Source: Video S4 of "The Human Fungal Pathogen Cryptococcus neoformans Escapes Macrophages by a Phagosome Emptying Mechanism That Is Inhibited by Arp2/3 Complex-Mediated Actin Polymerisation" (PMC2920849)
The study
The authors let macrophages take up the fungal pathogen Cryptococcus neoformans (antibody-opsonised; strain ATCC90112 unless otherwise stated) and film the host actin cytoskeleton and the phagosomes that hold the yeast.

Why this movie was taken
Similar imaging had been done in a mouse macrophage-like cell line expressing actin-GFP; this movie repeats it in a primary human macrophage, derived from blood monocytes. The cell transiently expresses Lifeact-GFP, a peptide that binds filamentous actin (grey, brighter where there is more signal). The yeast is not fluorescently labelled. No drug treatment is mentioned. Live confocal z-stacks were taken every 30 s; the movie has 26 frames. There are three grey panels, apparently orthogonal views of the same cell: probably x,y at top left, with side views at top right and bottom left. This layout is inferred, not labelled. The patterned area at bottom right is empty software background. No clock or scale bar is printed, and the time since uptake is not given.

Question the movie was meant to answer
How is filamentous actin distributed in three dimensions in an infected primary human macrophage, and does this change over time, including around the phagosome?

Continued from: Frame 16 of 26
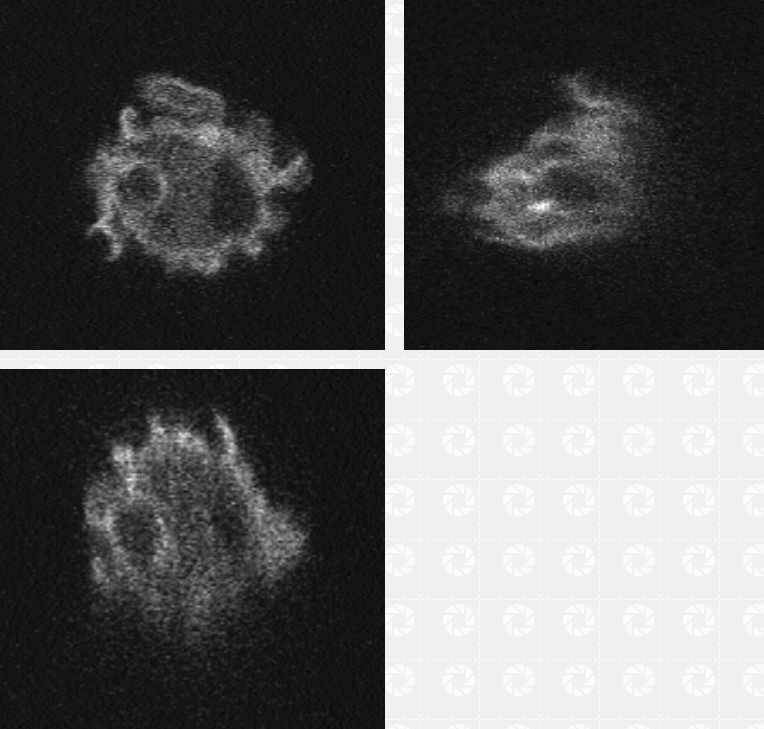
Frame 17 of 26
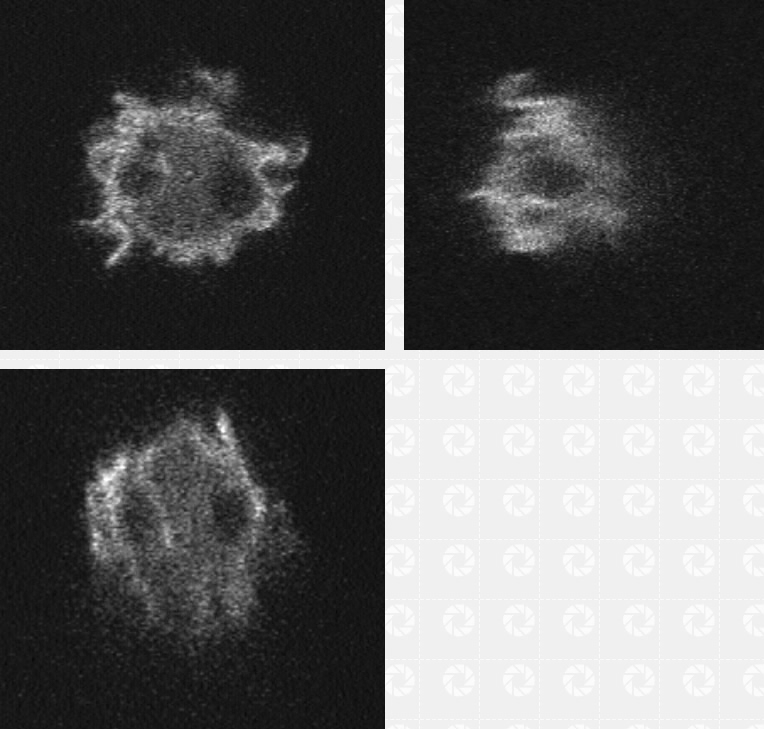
The macrophage now loses the second dense actin patch too, leaving a thin, uneven coat on the presumed phagosome. In the side view where that patch was brightest, a weaker, longer Lifeact line borders the same side of the lumen and appears to run into a cortical spike. The patch has probably been severed and partly reassembled as a thinner sheet, although a shifted cut could show a neighbouring fold instead. The two patches were thus lost about 30 s apart, so each is short-lived. Face-on, only part of the cell-facing rim stays distinct; the other side view keeps a short inner line, while dense actin builds along the outer side, where cortex and coat cannot be separated.

The broad looped fold shrinks to a small remnant, as expected of a collapsing ruffle. The presumed bleb's broad bulge in depth fades to haze beside a sharp cortex, but a curled, actin-rich arm persists face-on with almost the same reach and may now lie outside that side section. It is therefore more likely remodelling than withdrawn. The larger dark region is clearer in depth, bordered outside by cortex but without a distinct coat of its own.

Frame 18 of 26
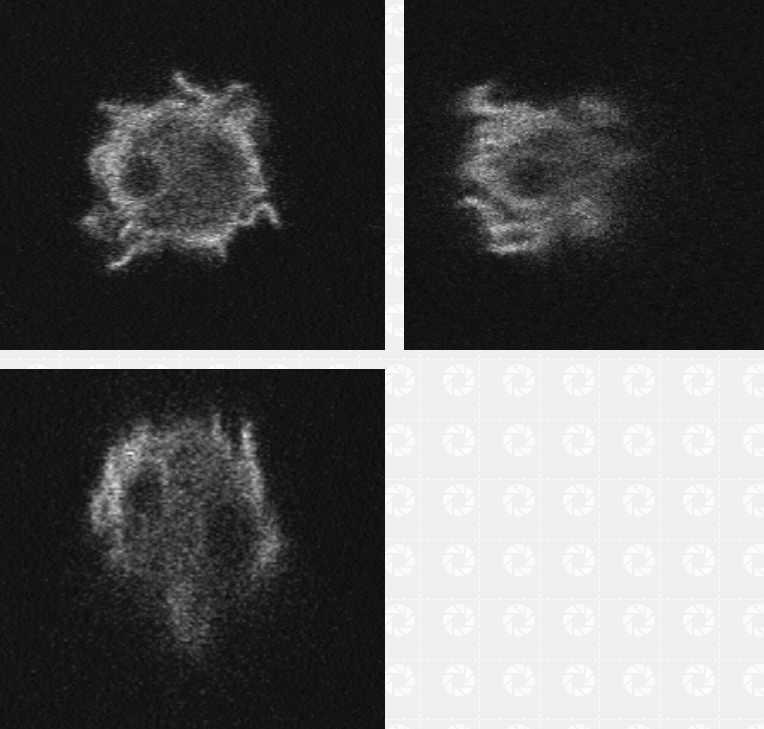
The macrophage now leaves only a faint coat on the presumed phagosome, continuing the loss that followed the two dense patches. Face-on, a weak, fairly even Lifeact rim still surrounds a rounder lumen, but the distinct inner arc is gone. Both side views also lose their sharp lines, keeping a soft border around the lumen. Severing is probably outpacing nucleation again: the phagosome has shifted in depth, but all three sections have followed it and cross near its middle, so a cut at its edge does not explain the weak rim. The line I read as a patch reassembled into a sheet may instead have been partly cortical: the spike it joined is now a surface fold, separated from the phagosome by a dark cleft.

The cortex stays rich in filaments as the cell outline becomes more compact. The curled arm left by the presumed bleb is gone, leaving a fairly smooth edge with a short hook. It may have retracted, but the face-on section now lies at another depth, so it may only have left the section. Thin ruffles project elsewhere, and a hazy extension appears at one depth end, too blurred to identify.

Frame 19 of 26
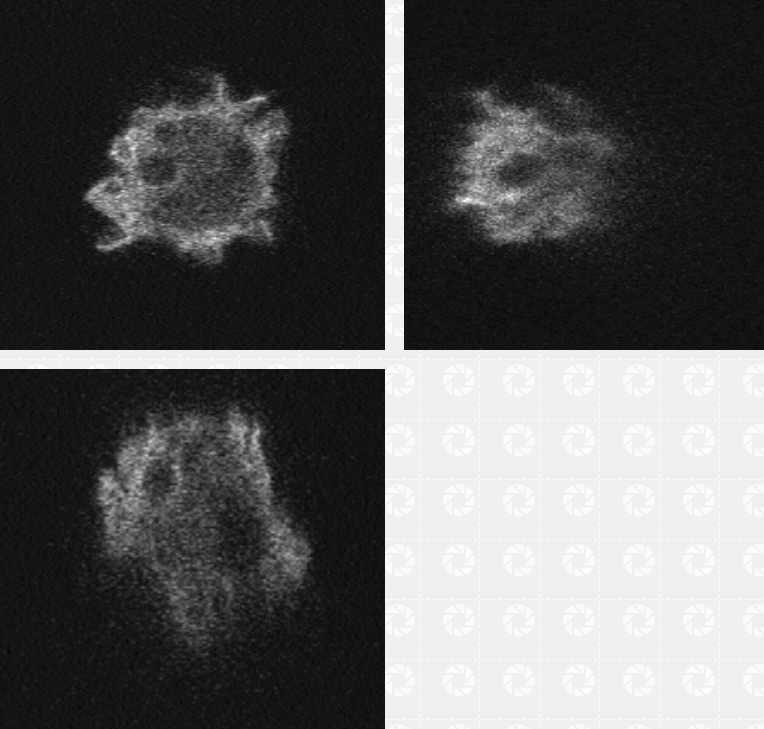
The macrophage has probably begun rebuilding a thin coat on the presumed phagosome, though the views disagree. One side view now shows a narrow Lifeact rim around most of a smaller lumen, and the other gains denser signal beside it, including a short line near a bright cortical spike. Face-on, the rim remains weak, clearest as a faint inner arc. This fits modest renewed nucleation rather than another dense shell or patch. The stiff yeast is unlikely to have shrunk, so the cut probably passes nearer its edge as cell and phagosome shift together, which could also sharpen the rim.

A second, smaller dark space appears between phagosome and cortex, without a distinct coat; it could be a vacuole, a macropinosome or a fold in section, as no uptake was seen.

Beside the phagosome, thin ruffles give way to a broad, pointed fold enclosing a small hollow, while the opposite side bulges outward. The hazy extension widens and joins the cell body, so it is probably part of the cell.

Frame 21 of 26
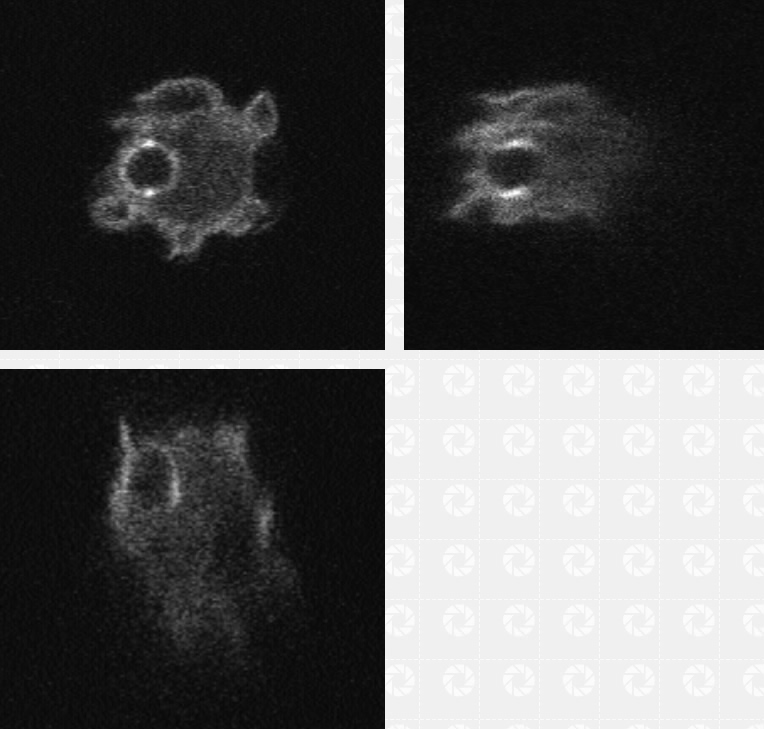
The macrophage has assembled its clearest complete actin shell yet around the presumed phagosome. Assembly starts on one side: within 30 s the cell-facing rim gains a bright focus and a sharp arc in depth. By 1 min, Lifeact forms a closed ring face-on, with two dense patches at opposite sides that appear as paired bars in one side view. The weak rim in my last note was therefore probably the start of a full shell. Nucleation, probably by Arp2/3, may spread from one site or fire at several. A more central cut makes the lumen clearer in the first 30 s, but the section then stays at the same depth, near the middle, while the ring closes, so this completion is real. The cortex and cytoplasm look dimmer, probably from display scaling, so actin need not have moved from them. The depth ends remain faintly coated.

Nearby, a broad, arched protrusion rises within 30 s and persists, either a ruffle or a bleb. The pointed fold rounds into small loops, then partly collapses.

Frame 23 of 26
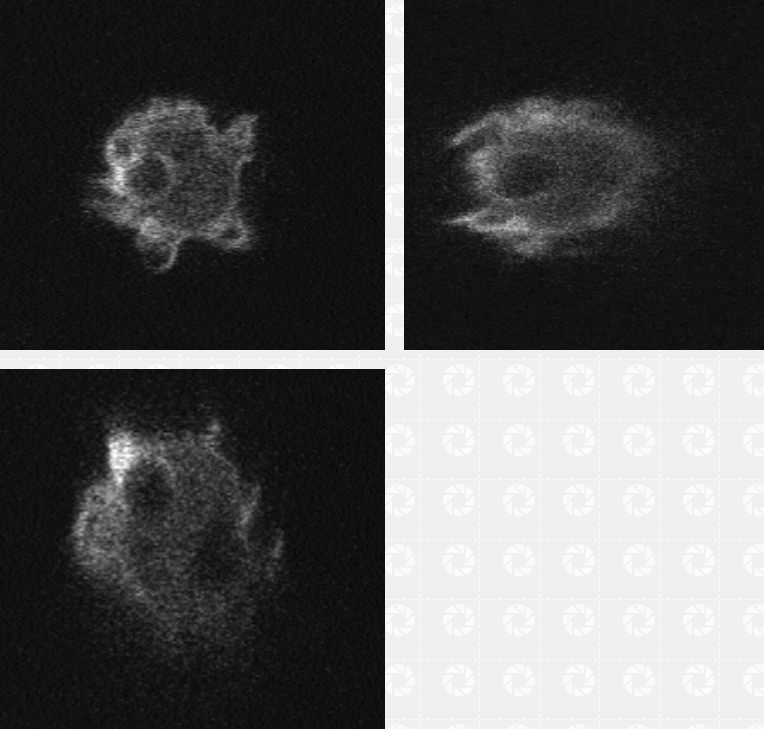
The macrophage dismantles its complete phagosomal shell within a minute, most of it in the first 30 s. Both dense patches vanish face-on and their paired bars disappear from the side view, while the cell-facing arc in depth fades to a soft border. The cytoplasm and cortex look no dimmer, and the sections stay close to the middle of the phagosome, so neither display scaling nor a changed cut explains this loss; severing has probably overtaken nucleation again. By the end a thin inner arc remains face-on, so some filaments persist.

Meanwhile, Lifeact builds over both 30 s steps into a dense mass at the phagosome's outer shoulder, near one depth end, where a thin spike stood before. It is probably a thickened ruffle or cortical patch, but coat and cortex cannot be separated there.

Below this mass, the cell bulges outward in depth with diffuse signal inside a faint rim, perhaps a bleb. The arched protrusion settles into the cell outline, a hooked flap rises and largely collapses on the far side, and a thin-rimmed loop forms near the phagosome.

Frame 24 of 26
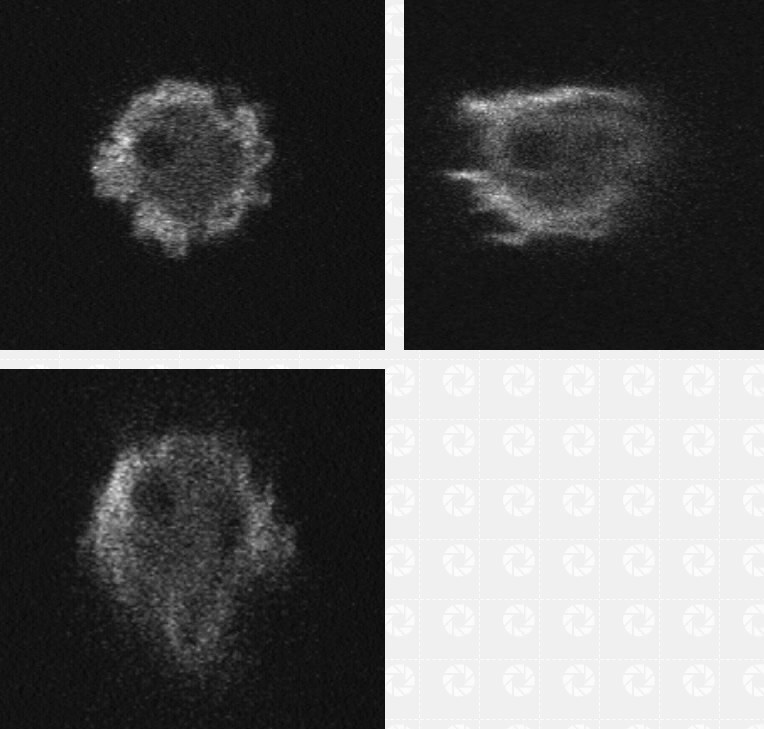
The macrophage now has almost no distinct actin coat on the presumed phagosome, completing the loss of its last full shell. The thin inner arc that remained face-on is gone: the signal there is no higher than in the cytoplasm, and in all three views the yeast-sized space grades softly into its surroundings. Severing without renewed nucleation would explain this, and the persisting lumen suggests that the yeast stays enclosed. The cell outline has changed and the phagosome has moved in depth, but all three sections still pass through its middle, so this is the clearest bare state so far rather than a cut near its edge.

The dense mass at the phagosome's outer shoulder also disappears within 30 s, leaving a longer, weaker band of cortex. It was therefore short-lived, probably a ruffle or cortical patch that collapsed or left the section.

Face-on, the separate loops give way to a broad, ruffled cortex around a rounder cell, either from folding back or from a cut through sloping membrane. At one depth end, a tapered extension with a faint Lifeact rim appears, perhaps a bleb or fold.

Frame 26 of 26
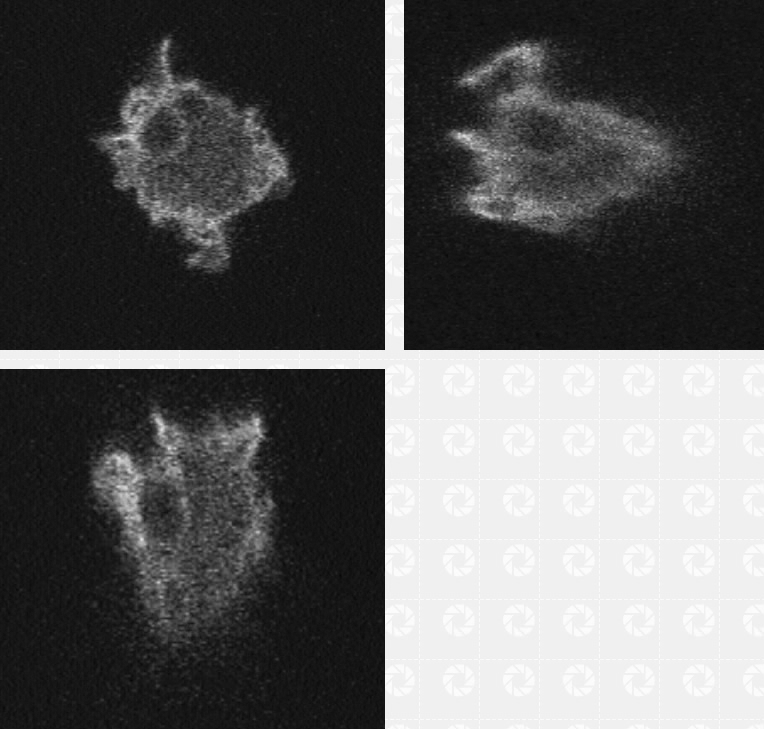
The macrophage is rebuilding a thin actin coat on the presumed phagosome as the movie ends. For the first 30 s the lumen stays clear but has no distinct rim, even though it looks larger and darker, so the bare state was not merely a cut near its edge. Within the next 30 s, Lifeact traces a thin, nearly closed ring face-on and a cell-facing arc in one side view; the other keeps only a soft border. Renewed nucleation, probably by Arp2/3, would explain this, although the cell has also shifted. Another gain after near-complete loss supports repeated, uneven cycles of assembly and disassembly around a yeast that apparently stays enclosed throughout.

The surface reorganises in the same last 30 s: the rounded, ruffled edge sends out a thin spike near the phagosome and a broad lobe elsewhere, while the side views show tall folds, one arching away from the body. The spike may be a ruffle cut edge-on or a filopodium. A small uncoated dark space also reappears beside the phagosome, its identity still unknown.

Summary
The macrophage remodels two actin systems at once: a permanent cortex that ruffles, and an intermittent coat on a compartment that probably holds a yeast. Lifeact marks a partial coat at 0 min, which fades by 1 min. A near-complete shell forms at 1.5–2 min, becomes uneven but persists to about 3.5 min, then weakens until 5 min. A sharp shell returns at 5.5 min and resolves into dense patches at 6–7 min. One patch disappears by 7.5 min and the other by 8 min, leaving a faint coat at 8.5 min. A complete ring forms by 10 min, loses most of its actin by 10.5 min and has no distinct rim at 11.5–12 min; a thin ring returns at 12.5 min. Face-on, the cell-facing rim reaches about two to four times the cytoplasmic signal in the strong phases and falls to the cytoplasmic level at 11.5 min. Local nucleation, probably by Arp2/3, alternating with severing, probably by cofilin, would explain this. The cortex persists while ruffles and probable blebs come and go, and nothing shows the yeast leaving. In other work, host actin polymerisation suppresses expulsion of Cryptococcus (PMC5900056), and filaments persisting around phagosomes block lysosome fusion in human macrophage-like cells (PMC7744523); neither function is tested here.

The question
Filamentous actin lies mainly in the cortex and its protrusions, and intermittently forms an uneven shell around the presumed phagosome. Both change within 30 s. The movie answers partly. Change over time is well supported: frames 4, 6, 12 and 21 show strong coats, frames 14–15 show dense patches, and frames 18 and 24 show faint or almost absent coats. The three sections were repositioned to follow the phagosome and cross near its middle in these key frames, except for one off-centre side view in frame 12, so the coat's cycles are not cuts drifting across it. Some side views are off-centre (frames 7–9, 12 and 19), and changes in section depth make several surface events uncertain. Matching rims in all three views of frame 12 best support a three-dimensional shell. Coverage at the depth ends is uncertain because of blur, the outer coat often cannot be separated from cortex, and the yeast is unlabelled. The larger, uncoated dark region could be the nucleus, which looks similar in a companion mouse macrophage movie. One cell cannot show how common this is.

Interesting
First, the two dense patches at 6.5–7 min move with the phagosome but disappear about 30 s apart. Nucleation may therefore be switched locally on its membrane. Confidence is moderate. Faster volumetric imaging with labelled Arp2/3 or N-WASP, a membrane marker and labelled yeast would test this, as would Arp2/3 inhibition.

Second, strong shells appear at about 1.5–2, 5.5 and 10 min, separated by weak phases, and the episodes last from one frame to about 2 min. A companion mouse macrophage movie instead shows one long episode of roughly 8 min, with bright patches that change position around the phagosome. A recovery period may limit reassembly here, although assembly could equally be random. Confidence is low with three episodes and one cell of each type. Longer recordings of many phagosomes, with whole-shell measurements, would reveal the interval distribution; inert opsonised beads would show whether live yeast matters.

Third, the protrusion at 6.5 min has a thin rim and an actin band across its base, suggesting a bleb that left its old cortex behind. It narrows into an actin-rich arm but keeps almost the same reach until 8 min, whereas blebs typically retract over 1–2 min (PMC4632591), so it may have become a ruffle. Confidence is low to moderate. A membrane dye, myosin II imaging and blebbistatin would distinguish them and show whether blebbing is linked to phagosomal coating.

